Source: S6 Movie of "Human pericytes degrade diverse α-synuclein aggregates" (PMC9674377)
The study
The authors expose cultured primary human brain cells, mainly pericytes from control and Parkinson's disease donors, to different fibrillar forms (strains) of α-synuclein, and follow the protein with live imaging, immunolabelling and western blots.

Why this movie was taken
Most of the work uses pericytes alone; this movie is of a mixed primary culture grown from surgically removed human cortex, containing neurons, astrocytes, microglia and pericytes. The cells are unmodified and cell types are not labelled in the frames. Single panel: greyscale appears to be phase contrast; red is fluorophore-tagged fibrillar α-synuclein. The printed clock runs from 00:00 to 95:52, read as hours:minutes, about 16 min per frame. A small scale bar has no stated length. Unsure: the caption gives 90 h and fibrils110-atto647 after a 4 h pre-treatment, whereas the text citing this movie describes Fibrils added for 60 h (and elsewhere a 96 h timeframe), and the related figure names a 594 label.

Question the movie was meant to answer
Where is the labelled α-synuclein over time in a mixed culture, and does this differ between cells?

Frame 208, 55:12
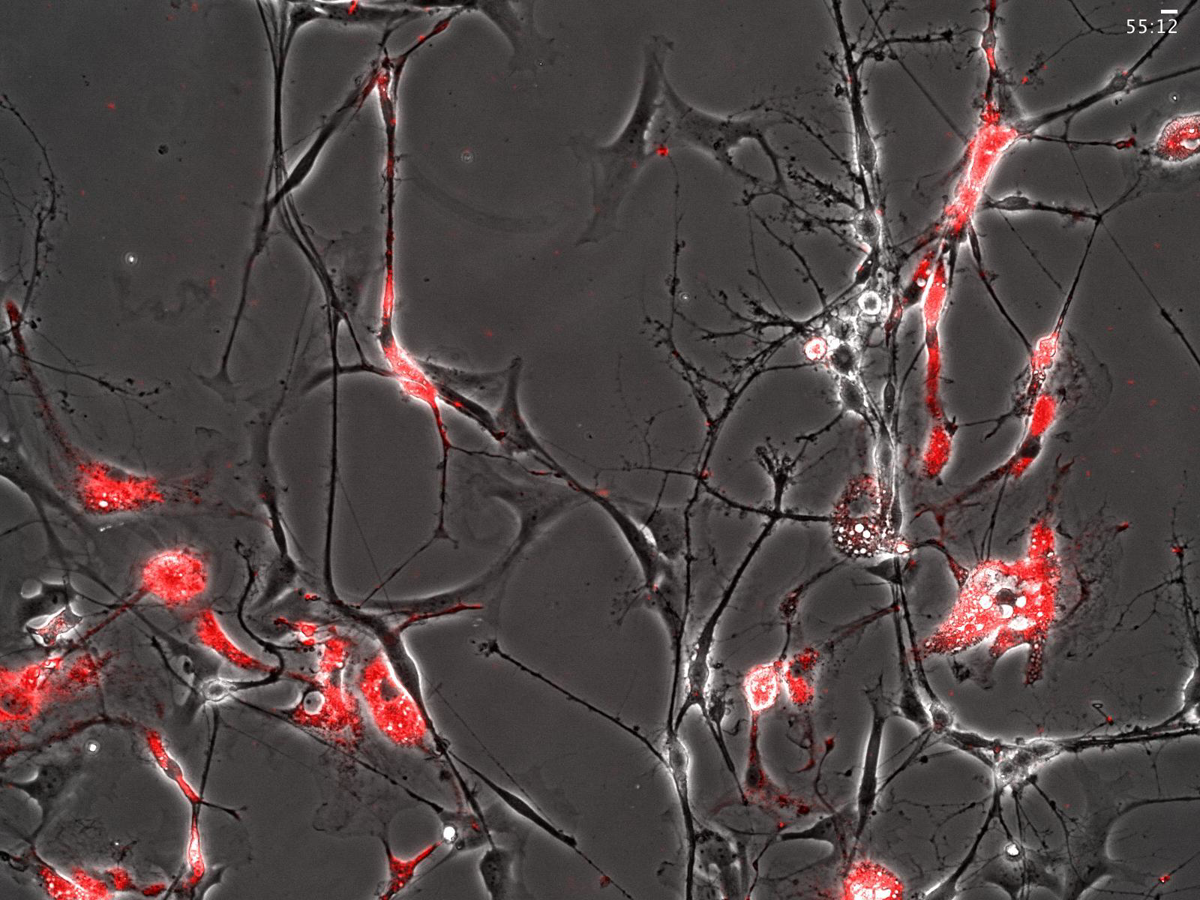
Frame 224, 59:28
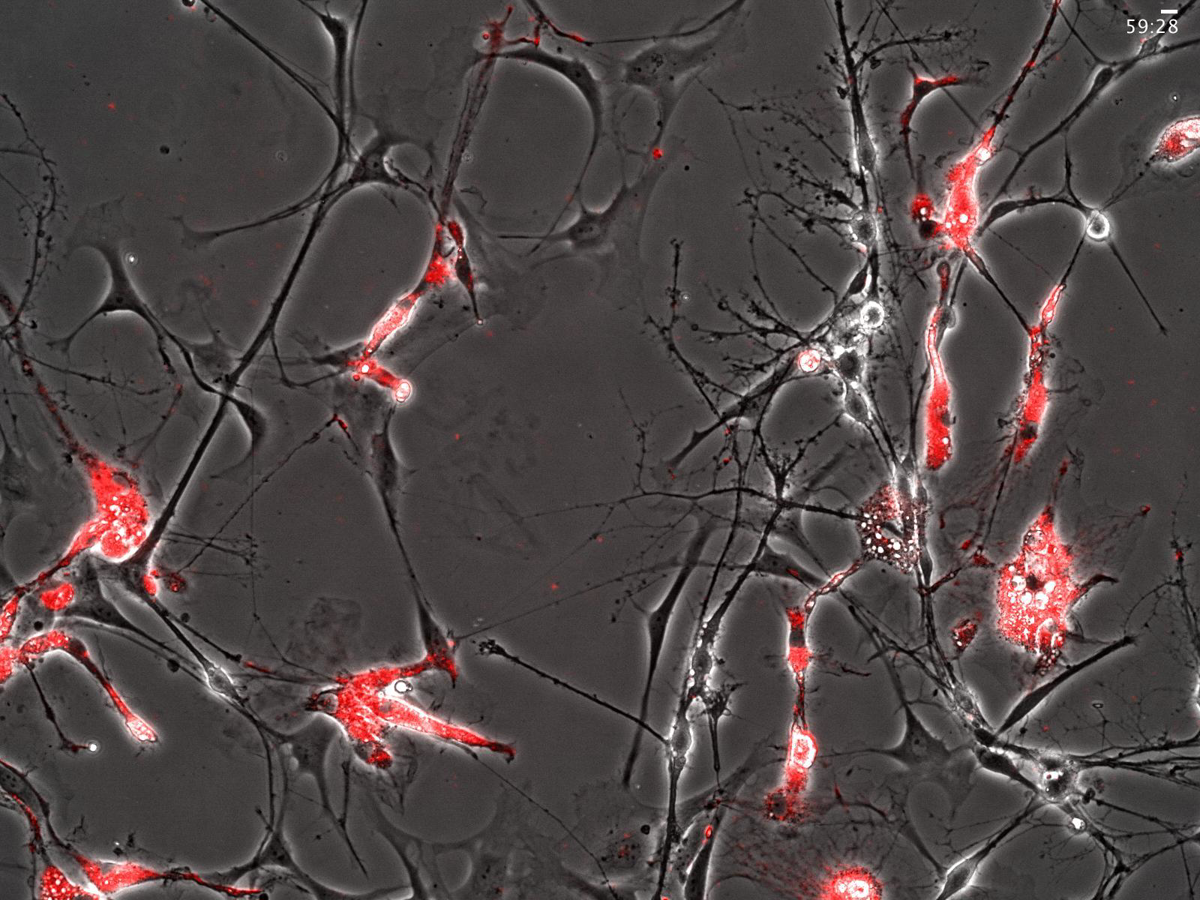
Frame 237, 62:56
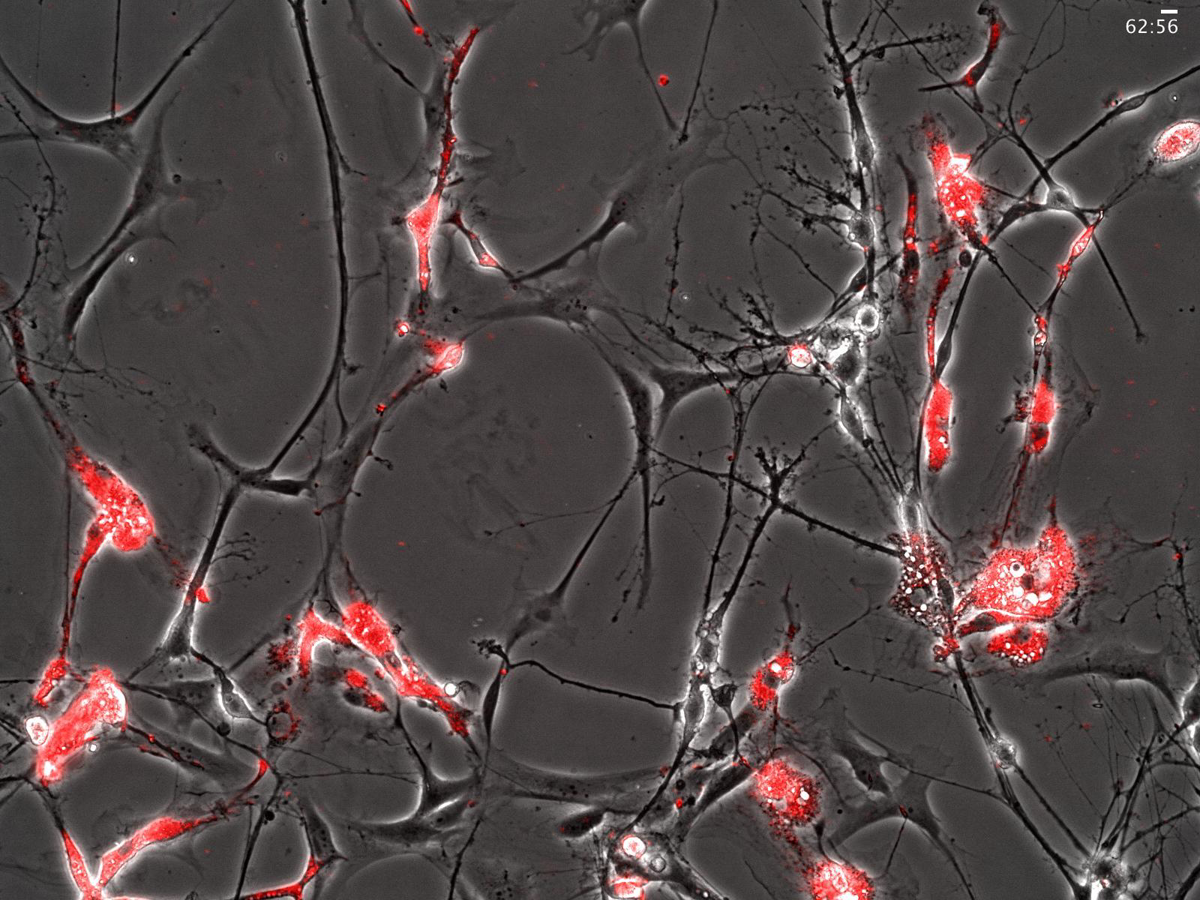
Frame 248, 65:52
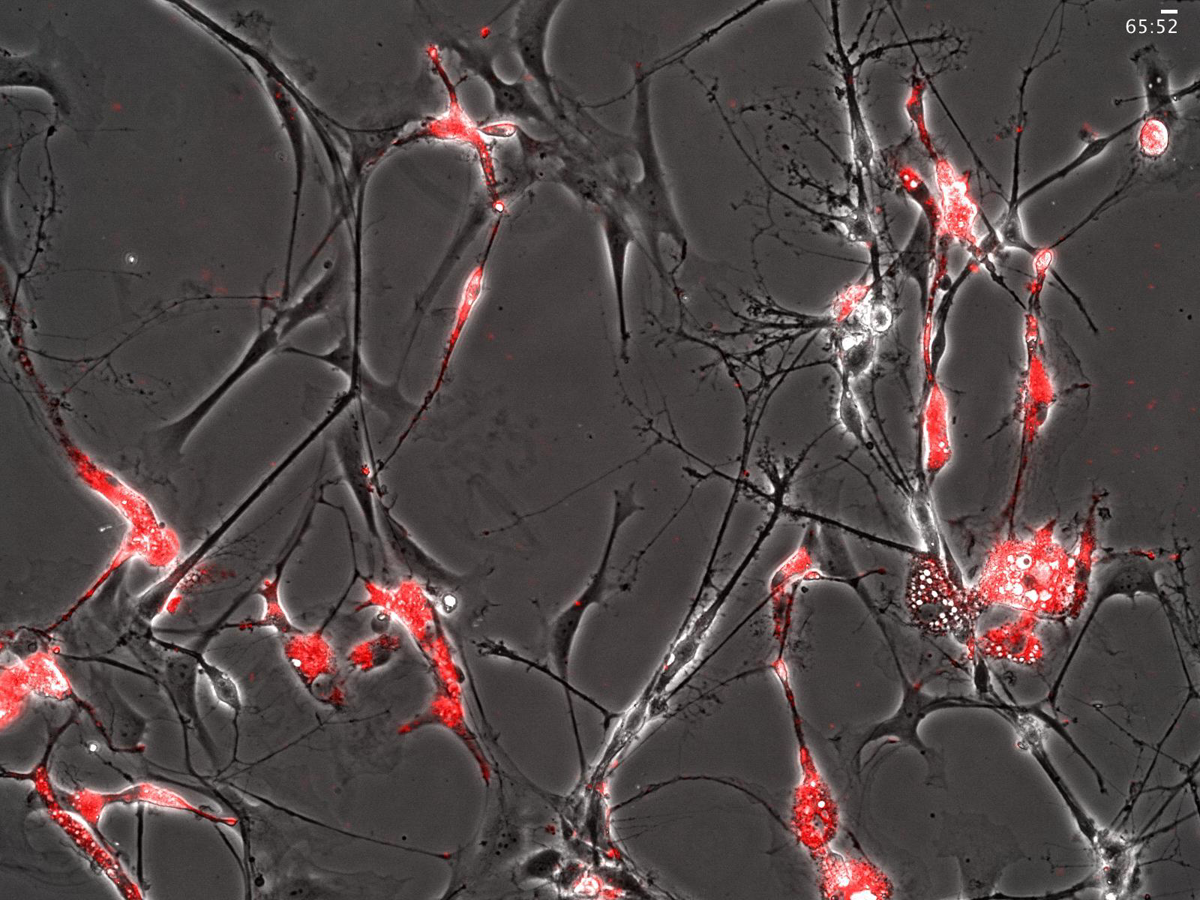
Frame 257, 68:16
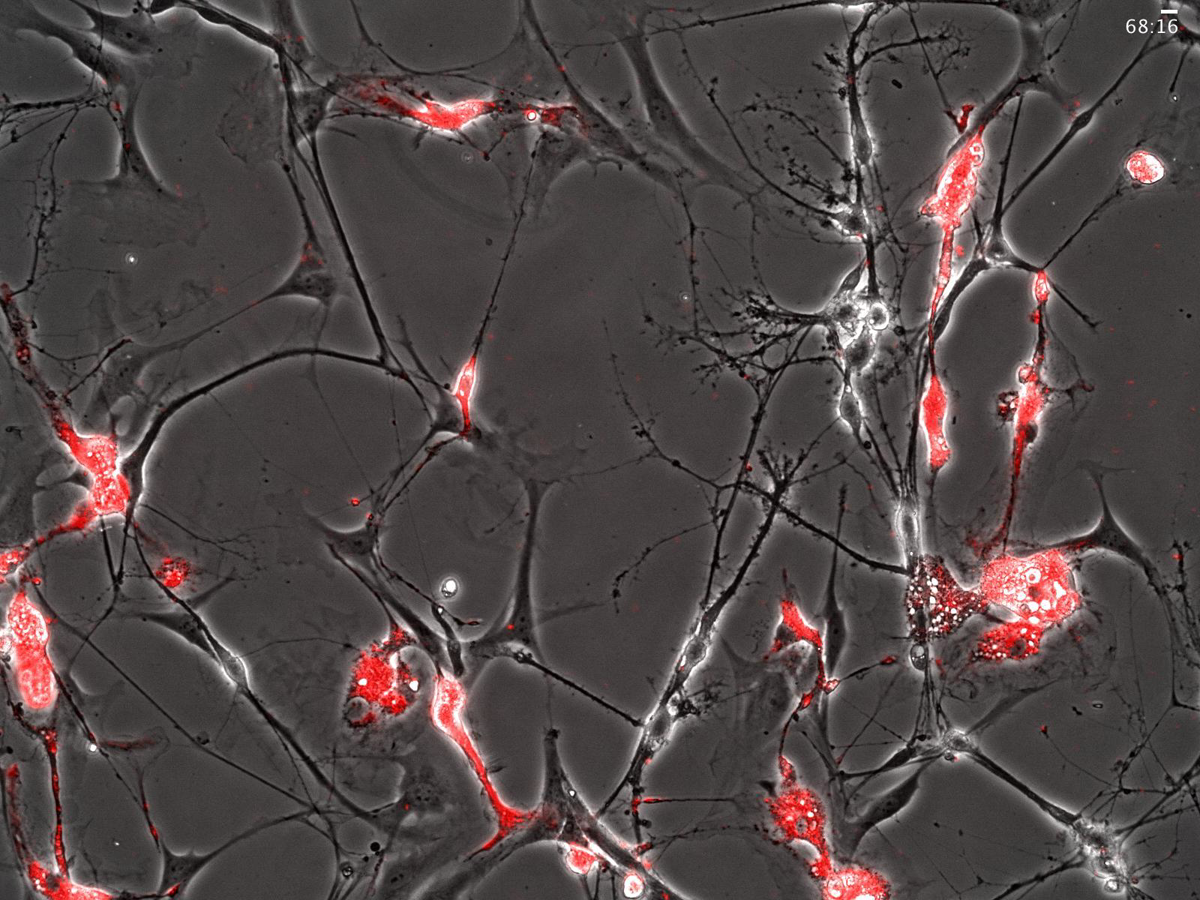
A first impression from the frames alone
All probable divisions noticed occur in nearly unlabelled cells. Rounding followed by paired bodies and re-spreading is seen or noted near 54:40, 76:40, 79:52 and 94:16, each in a cell with little label; none was recognised in a strongly loaded cell. Four events are few and bright cells may mask division. Still, this suggests a cycling, low-load population beside a loaded, non-dividing one. In adult human brain cultures, pericytes and fibroblast-like cells are usually the proliferating cells, and microglia divide little. If these flat cells are pericytes, their low load is unexpected for a study centred on pericyte uptake; if they are another type, it may simply reflect lineage. Dilution at division, late birth or a load-induced arrest are further options.

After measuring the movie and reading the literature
Dividing cells are dim; bright ones are microglia
In one film of mixed human brain cells, none of 19 accepted divisions was in a brightly α-synuclein-loaded cell, most simply because the bright cells are microglia, which rarely divide, while the dim flat cells are probably pericyte- or fibroblast-like cells, which do.

Two tests this claim needs could not be run: nothing marks cell type live, and no mixed culture without fibrils was filmed. What follows is therefore a count plus an inference.

The count holds. Using phase without red, I accept 19 divisions in this one field (18 if frames 55 and 63 are one lineage), with five uncertain cases left out. The reader's four events are real, and eight early divisions were missed. One rounded or contracted body is seen in 16 of 19; in three the pair appears between frames. Red coverage at the event has median 0.00, against 0.89 for 257 repeat samples of loaded regions, and other thresholds and radii keep the median at 0.00-0.02. Exceptions are a cell with a bright clump passed to one daughter (frame 301), one overlapping red processes (271), and two with specks or faint red (14, 206). None of the 19 was in a strongly loaded cell, with 13-20 loaded regions per sampled frame from hour 16.

The simplest reason is lineage. S7 labels bright cells 'Microglia' and dim flat ones 'Pericyte'; Fig 6 and text identify high-load cells as CD45+/IBA1+ microglia. Adult human microglia label with BrdU at 4.2% in 24 h, while pericyte/fibroblast-like cells are the proliferating ones. At that rate 13-20 loaded cells would give 0.9-2.8 divisions in 80 h, so zero has chance 0.06-0.40. Zero is unremarkable for microglia, and cannot show arrest. That the flat cells are pericytes is inferred.

Evidence on load itself is mixed. In S1 a pericyte with perinuclear red divides into two red daughters, and the paper states that aggregates do not inhibit pericyte division. But in S5 four of five clear divisions lack a red clump, and the most loaded cell was not seen to divide. Display scaling differs between movies, so loads cannot be equated. Detection bias also remains: scoring was not blind, and sensitivity in cells loaded as in S6 was not measured.

Nearest known result is PMC4105169, which gives the same contrast without α-synuclein. The source paper contains both ingredients but, in the passages read, not their combination. What is left is a count that known biology predicts. A division-free stretch, frames 66-185, is post hoc and weak (p 0.008, or 0.056 with one doubtful event). EdU with IBA1 and PDGFRβ, with and without fibrils, would settle the rest.

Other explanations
1. Load arrests division, about 8% as main cause. For: 0 of 19 here; in S5, 4 of 5 clear divisions lack a red clump, and the very loaded large S5 cell was not seen to divide. Against: in S1 a pericyte with perinuclear red divides into two red daughters, and the paper says aggregates do not inhibit pericyte division. Displays differ between movies, so S1 load cannot be equated with S6 load. Not excluded for microglia or very high load.
2. Dilution at division, about 5% as contributor. For: daughters must share label. Against: mothers are dim before dividing and one halving cannot bridge 0.89 to 0.00. Divisions before the movie are unseen.
3. Detection bias, about 7%. For: detector favours round phase-bright bodies; loaded cells are granular and crowded; scoring was not blind; sensitivity for S6-level load was never measured. Against: a similar detector found red-containing pericyte divisions in S1; loaded rounding candidates (frames 215-216, 306, 317, 332) did not resolve into daughters.
4. Separate cells meeting: rejected for 16 of 19, where one rounded or contracted body is seen; the other 3 rest on the sudden equal pair and re-spreading.
5. Late birth: not tested by lineage tracking; unlikely as a general cause, since dim cells divide from frame 7.

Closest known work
Nearest: PMC4105169 (opened at passages): in mixed human biopsy brain cultures microglia and astrocytes do not normally proliferate, pericyte/fibroblast-like cells do. Same contrast, seen by passaging and markers; no α-synuclein, no live imaging.
PMC9674377 (source, opened): high load = microglia; pericytes divide despite aggregates. Not combined for S6.
PMC3729740 (opened at passages): basal BrdU in adult human microglia 4.2%; no α-synuclein.
PMC9569325 (abstract seen; opening returned one methods passage): human pericytes and microglia given α-synuclein aggregates; no division comparison seen in what I read.
PMC10834256, PMC12758206 (abstracts only): microglial fibril uptake; faster glial degradation.
Left as new: only the direct count of 0 of 19 divisions in loaded cells in one field, which these results predict.

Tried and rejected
Separate cells meeting: rejected in 16 of 19 events. Divisions among loaded rounded cells: searched, none resolved. Missed events in frames 70-186: lower-threshold search gave only a doubtful rounding at frame 157. Two division waves: dropped, post hoc p 0.008, or 0.056 with that event. Threshold and radius changes: result stable except frames 271 and 301. Not achieved: blind scoring, count of unlabelled cells at risk, detector sensitivity in S6-level loaded cells, lineage tracking. First script failed on an import.

